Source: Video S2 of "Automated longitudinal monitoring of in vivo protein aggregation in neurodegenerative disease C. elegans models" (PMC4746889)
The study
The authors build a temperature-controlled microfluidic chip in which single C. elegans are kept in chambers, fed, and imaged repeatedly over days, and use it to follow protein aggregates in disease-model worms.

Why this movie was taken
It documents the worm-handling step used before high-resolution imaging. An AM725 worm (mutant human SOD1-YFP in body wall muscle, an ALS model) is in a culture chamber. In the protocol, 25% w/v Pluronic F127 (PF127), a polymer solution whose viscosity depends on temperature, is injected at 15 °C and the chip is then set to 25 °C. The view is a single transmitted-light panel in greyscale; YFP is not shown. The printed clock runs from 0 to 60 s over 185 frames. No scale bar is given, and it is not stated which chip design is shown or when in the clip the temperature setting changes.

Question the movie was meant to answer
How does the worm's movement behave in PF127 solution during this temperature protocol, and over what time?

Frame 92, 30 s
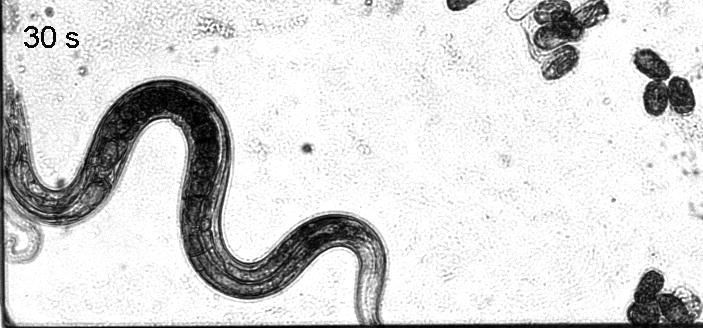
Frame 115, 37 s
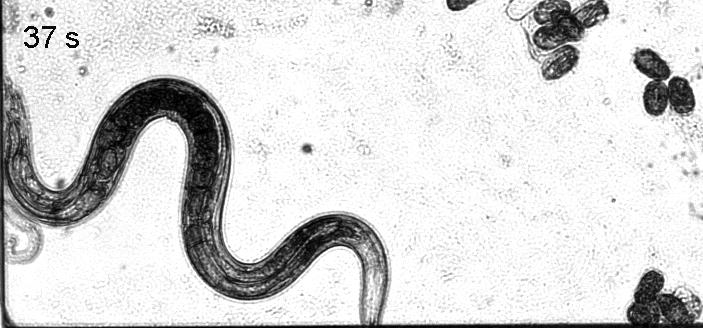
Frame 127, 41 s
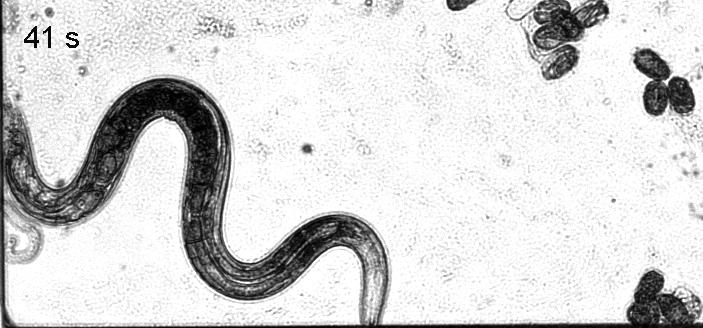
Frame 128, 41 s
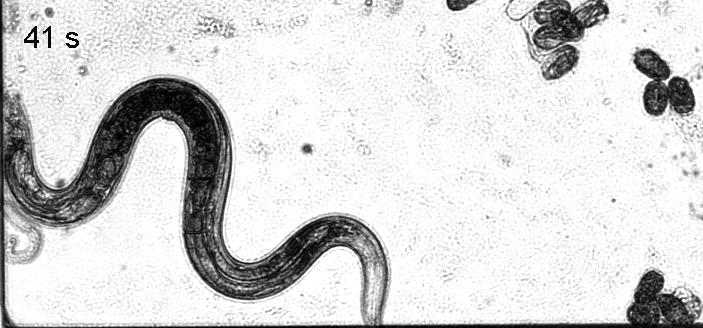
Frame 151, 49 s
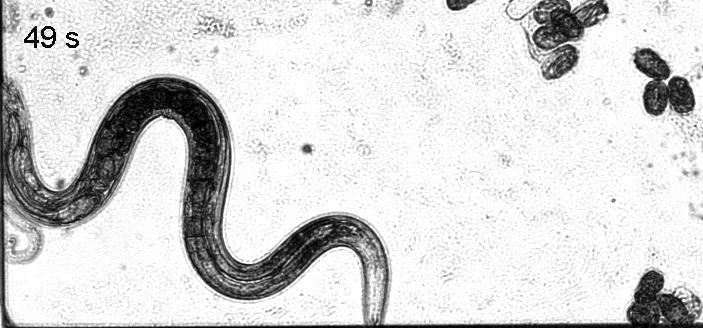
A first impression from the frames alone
A defecation-like posterior then anterior squeeze runs while locomotion is arrested. The hind body shortens at about 40-41 s and relaxes. The head and neck then shorten from both ends at about 44 s and release by 45 s, while the S-wave stays fixed. The order and delay fit the posterior and anterior body contractions of the defecation motor programme, which an intestinal calcium rhythm paces in other work. If so, the gut pacemaker and its muscle outputs continue through PF127 restraint, and SOD1-expressing muscle at both ends still contracts. The delay is about 3.5 s, slightly shorter than the value cited in the notes, which could reflect temperature, load or coarse sampling. There is one cycle and no visible expulsion, so the identity is an inference.

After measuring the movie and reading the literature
A worm held still keeps its gut rhythm
One worm whose crawling had stopped in a stiffening gel still squeezed its tail end and, about three and a half seconds later, its front end, which looks like one normal round of the known defecation rhythm.

What cannot be tested comes first: this is one sequence in one worm in one 60 s clip, with no calcium signal, visible expulsion, control strain, or known gel state at that moment. The other movie is unusable.

The worm crawls backwards for the first half-minute, slips tailward twice (frames 90 and 98) and lies still from about frame 102. Debris, eggs and a neighbouring larva stay within about 0.2 px through the event, and the clock ticks evenly, so the movement is the worm's.

At about 40 s the tail is drawn towards the head. The hind segment loses 14.6% of its length by frame 126, the hindgut folds up, and it relaxes by frame 131. Its peak rate, 8.7% per frame, compares with at most 0.7% in 26 quiet frames and 0.6% in the two slips, so squeeze and slide are separated by the same measurement. As it relaxes, most of the body slides 3-8 px tailward. At 43.7-44 s the neck shortens from both ends, the mouth lifts from the wall, and both recover by frame 140. Maxima, peak speeds and onsets are 3.3-3.9 s apart.

The front squeeze is the weaker half. It is 2-6% depending on the segment, and the same region also changed length during the slide (1.8% in one frame). What marks it is convergence from both ends while the rest of the body is nearly still, two seconds after the slide ended.

Order, place and approximate interval match the posterior and anterior contractions of defecation, which in freely moving worms are 4.5 s apart with backward movement peaking between them. The slide seen here sits in that gap. I commit to one defecation cycle at 90%. The intestinal pacemaker is inferred, and the shorter interval, from one cycle, supports no claim about temperature, load or disease.

The source paper does not mention it in the text, Figs 4-7 or supplement text that I checked. The biology is expected: the rhythm has been recorded in immobilised and in genetically paralysed worms. None of the seven outside papers I opened, mostly in passages, reports it in Pluronic gel, but the original PF127 paper was not read, so absence in print is not established. The practical point is modest: a worm in gel may still squeeze and shift a few pixels. Several minutes of recording in gel would show whether it repeats.

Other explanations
(1) Failed reversal or struggle against the gel, 0.05. For: two tailward slips just before (frames 90, 98) and a third slide at 127-128. Against: the slips lack hind shortening (at most 0.6% per frame against 8.7%), and at frames 123-126 the tail moves headward over a nearly still mid-body.
(2) True pBoc, but front squeeze is a nose-touch withdrawal or elastic recoil after the slide, about 0.04. For: head presses on the wall; anterior segment also changes length during the slide. Against: six quiet frames (about 2 s) separate slide and squeeze, and the interval fits aBoc.
(3) Flow pulse, gel setting or stage movement, 0.01. Against: debris, eggs and larva do not move; strain is local and changes sign along the body.
(4) Egg-laying or vulval contraction, negligible: wrong place, no new egg seen.
(5) Stillness may be partly behavioural and not only gel restraint: not separable here; it concerns the arrest, not the squeezes.

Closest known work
Nearest: PMC4657007 (opened): automated detection of pBoc and aBoc, 4.5 s apart, 60 s period, backward movement between them. Same sequence and slide; differs in freely moving wild type, no gel, many cycles.
PMC9120479 (opened passages): periodic AVL/DVB calcium spikes at the roughly 45 s period in immobilised worms; same survival of the rhythm under restraint, read in neurons.
PMC3784516 (opened passages): pBoc and Exp with DVB calcium in worms paralysed by unc-13 under cover slides; genetic, not gel, arrest.
PMC2409367 (opened passages): steps and temperature dependence (about 59 s at 15 degC, 45-50 s at 20 degC).
PMC9374441 (opened passages): intestinal clock, freely moving worms.
PMC5839568 (opened passages): same laboratory, PF127 plus beads; passages read do not report defecation.
PMC6123791 (opened passages): PEG hydrogel; calls Pluronic gels soft; a search for defecation found nothing.
Krajniak et al., the PF127 method the source cites, was not opened.
Left as new: only the setting, one visible pBoc-slide-aBoc sequence in PF127.

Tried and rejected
First optical-flow centreline was misplaced; redrawn and repeated. Patch matching in the curved mid-body jumped between look-alike texture and hit its 10 px limit, so it was used only for static landmarks and the quiet baseline. Expelled material around the tail: none seen. Clock jumps, repeated frames: none. Slips at frames 90 and 98 as a second cycle: rejected, no hind shortening. Earlier cycle in frames 1-56: whole-body skeleton length was too noisy and depended on segmentation (641-765 px, with a step at frame 11), and stills every 3-4 frames show no hindgut bunching but could miss a 1-2 s event, so no conclusion. Other movie could not serve as a control.

